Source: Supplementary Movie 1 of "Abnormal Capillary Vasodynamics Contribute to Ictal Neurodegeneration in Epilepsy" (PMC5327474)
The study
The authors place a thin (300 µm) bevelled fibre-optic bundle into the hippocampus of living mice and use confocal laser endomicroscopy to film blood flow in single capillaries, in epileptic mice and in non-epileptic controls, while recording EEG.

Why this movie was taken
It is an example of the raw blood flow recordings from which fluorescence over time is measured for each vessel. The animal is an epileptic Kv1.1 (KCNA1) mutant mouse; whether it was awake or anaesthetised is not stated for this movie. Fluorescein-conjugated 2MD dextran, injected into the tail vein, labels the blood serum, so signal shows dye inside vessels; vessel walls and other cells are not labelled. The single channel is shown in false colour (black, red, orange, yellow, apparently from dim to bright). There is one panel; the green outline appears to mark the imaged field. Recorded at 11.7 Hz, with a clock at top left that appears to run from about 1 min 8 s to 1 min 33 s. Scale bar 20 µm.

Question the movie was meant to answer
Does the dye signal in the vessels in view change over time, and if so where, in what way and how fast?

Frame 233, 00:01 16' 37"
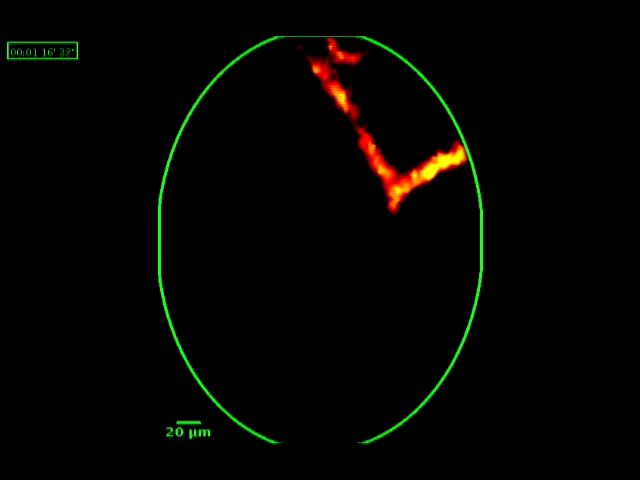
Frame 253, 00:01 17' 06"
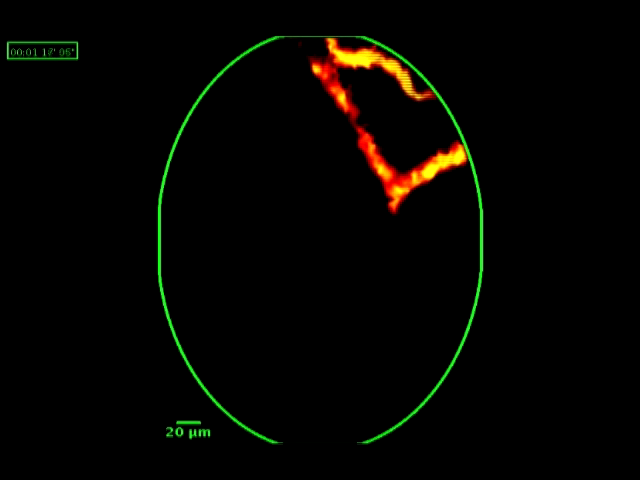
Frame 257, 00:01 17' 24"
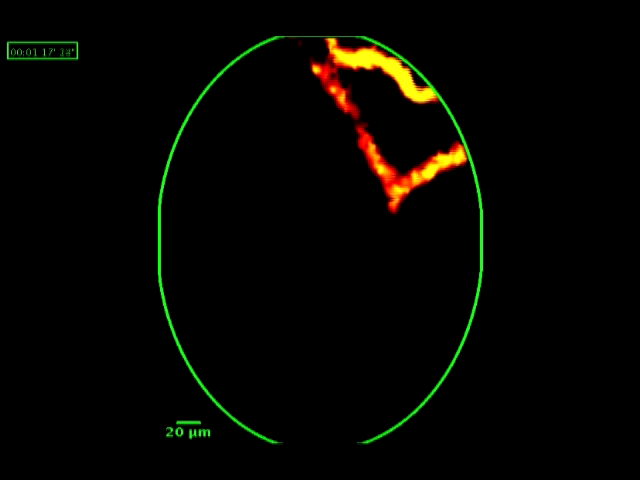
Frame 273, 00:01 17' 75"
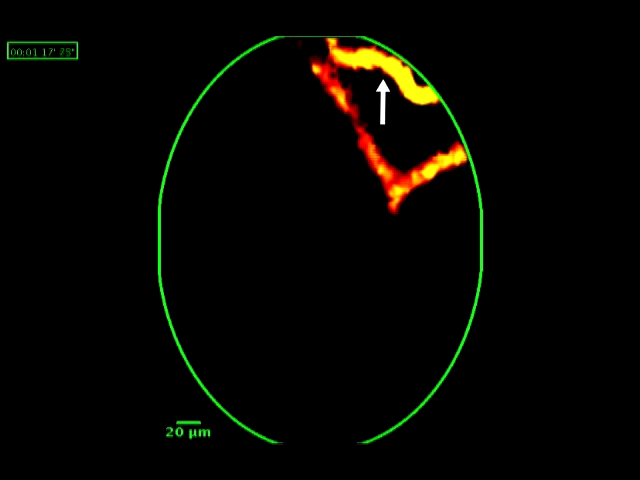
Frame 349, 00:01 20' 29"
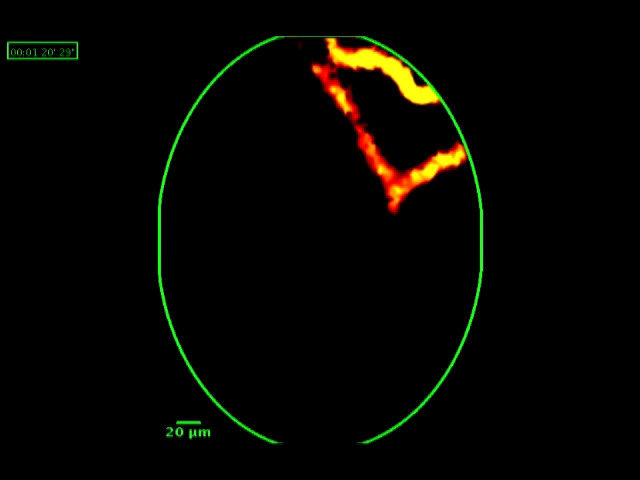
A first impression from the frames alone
The half that gains dye first also fades first, so the vessel does not retrace its path. Seen: the inner half appears by frames 233-245, ahead of the outer half at 253-257. The inner half is already mottled by 388-411 while the outer half stays near saturation, and the outer half loses its core only by about 651. Inference: if one uniform change of signal, or one focal movement and its exact reverse, made the vessel visible, the part to cross the display threshold first should be the last to fall below it. The halves break that rule. This favours a change propagating from the inner end, such as altered inflow, cell content or narrowing. A tilt that reverses along a different path remains possible, and saturation hides the true peak of each half.

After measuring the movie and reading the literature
Capillary fills end to end, fades from middle
In one event in one capillary of an epileptic mouse, dye refilled the vessel from one end to the other in about a second by the movie clock, then faded over many seconds, most completely near the middle, so the fade was not the refill played backwards.

The tests that would settle the cause could not be run: flow direction, lumen width and mural cells are not in this movie, and the display hides true brightness. What follows is one event in one vessel of one mouse.

A capillary that was dark at the start fills with dye and then fades. The first reader noticed that the half that filled first also faded first. I measured the signal along the vessel after undoing the colour map and masking outline and arrows.

The observation holds. Half-level is reached at frame 235 near the inner end, 249 in the middle and 253 outside, 0.6-0.9 s end to end by the movie clock. On fading, the inner parts pass the same level at 433-467 and the outer part at 599. No fade frame resembles a half-filled frame: the nearest differs by 159-243 units for frames 241-249, against 11 between adjacent frames.

One uniform change and its reverse fails, because the outer part, brighter during the fade, appears last. Field-wide drift or focus fails, because the neighbours stay within about 0.1 pixel. Depth movement of this vessel alone remains possible.

A change spreading from the inner end suits the filling but not the fade. By frames 550-580, with no arrow present, the middle is at 34 while the inner end is at 195. The middle declines faster than its neighbours in the same frames whatever display offset is assumed, and the authors' later arrows point there. Against a purely local fade, the other parts decline at similar relative rates late on, the middle is not first at the highest level, and lower inner peak brightness explains part of the early difference. I favour refilling from the branch end, then a loss centred near mid-vessel, by narrowing or cell packing. This is inference.

It does not repeat. In the one testable movie, from a healthy mouse, a limb roughly retraces, though across separate episodes. Supplementary Fig. 8B also looks like retracing.

The paper reports rapid release and slow reconstriction of this vessel. Its Supplementary Fig. 2A shows the uneven fade in stills, but one region per vessel is analysed and no order is given. Those stills are labelled 87.5 Hz and the movie 11.7 Hz, so speeds may be off about 7.5-fold; order is unaffected. Slow pericyte constriction with stalled cells is known. What is left is a modest spatial detail of a reported event.

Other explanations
1. One uniform change, displayed with a threshold, then reversed. Against: the outer half, brighter in the fade, should rise first but rises last (Spearman of fitted fade amplitude with rise time +0.54, where negative is predicted). A separable fade leaves 33 rms. For: late slopes outside the middle are similar. For rise plus fade together about 3%; for the fade outside the middle it is not excluded.
2. Field-wide focus, tilt or drift. Against: the V stays still. Depth movement of the curved vessel alone, along a different return path, is untested. About 10%.
3. Unequal peak brightness hidden by clipping. Explains part of the early inner dimming (plateau 414 and 495 against 510). Does not explain the rise order or the faster relative decline of the middle at any offset tried. A contributor.
4. Blood cells packing into a plasma-rich segment. Fits both phases; cells not visible here. About 30% for the fade.
5. A fade wave spreading from the inner end (first reader). For: fade order at level 450 and 255 rises with position (0.90, 0.81). Against: the middle is darkest in arrow-free frames while the inner end is still bright (34 against 195). About 10%.

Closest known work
Nearest opened: PMC5327474 (source). Same vessel, same fast release and slow fade, uneven fade visible in stills. Left as new: the measured order of filling, the measured mid-vessel focus of the fade, and that one does not retrace the other, in 1 event.
PMC7201096 (opened, passages): light-driven pericyte contraction narrows mouse cortical capillaries with fast and tens-of-seconds phases and can stall red cells; no filling or fade order in the passages read.
PMC10495839 (opened, passages): stall detection; no filling order in the passages read.
PMC9204343 (opened, passages): recanalisation of plugged capillaries over hours; no filling front in the passages read.
PMC5919759, PMC6971292 (abstract openings only): obstructed capillaries; precapillary sphincters.

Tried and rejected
Uniform separable fade, offsets 0-3000: 33-38 rms, against 11 between adjacent frames; on the rise 62-69. Same-window relative slopes: reject a uniform early fade for the middle, but do not reject it for the other parts late. Fade frame matching a rise frame: none. Flow direction by lag correlation: nothing in the curved vessel, zero lag in the left limb, so the test had no power for direction. Drift and focus through the V: none. Arrow masking: affects 15% of middle core pixels in frames 497-545 only; the result holds outside. Repetition: Movie 3 against, Movies 2 and 6 uninformative. One script ran out of memory part way and was rerun.

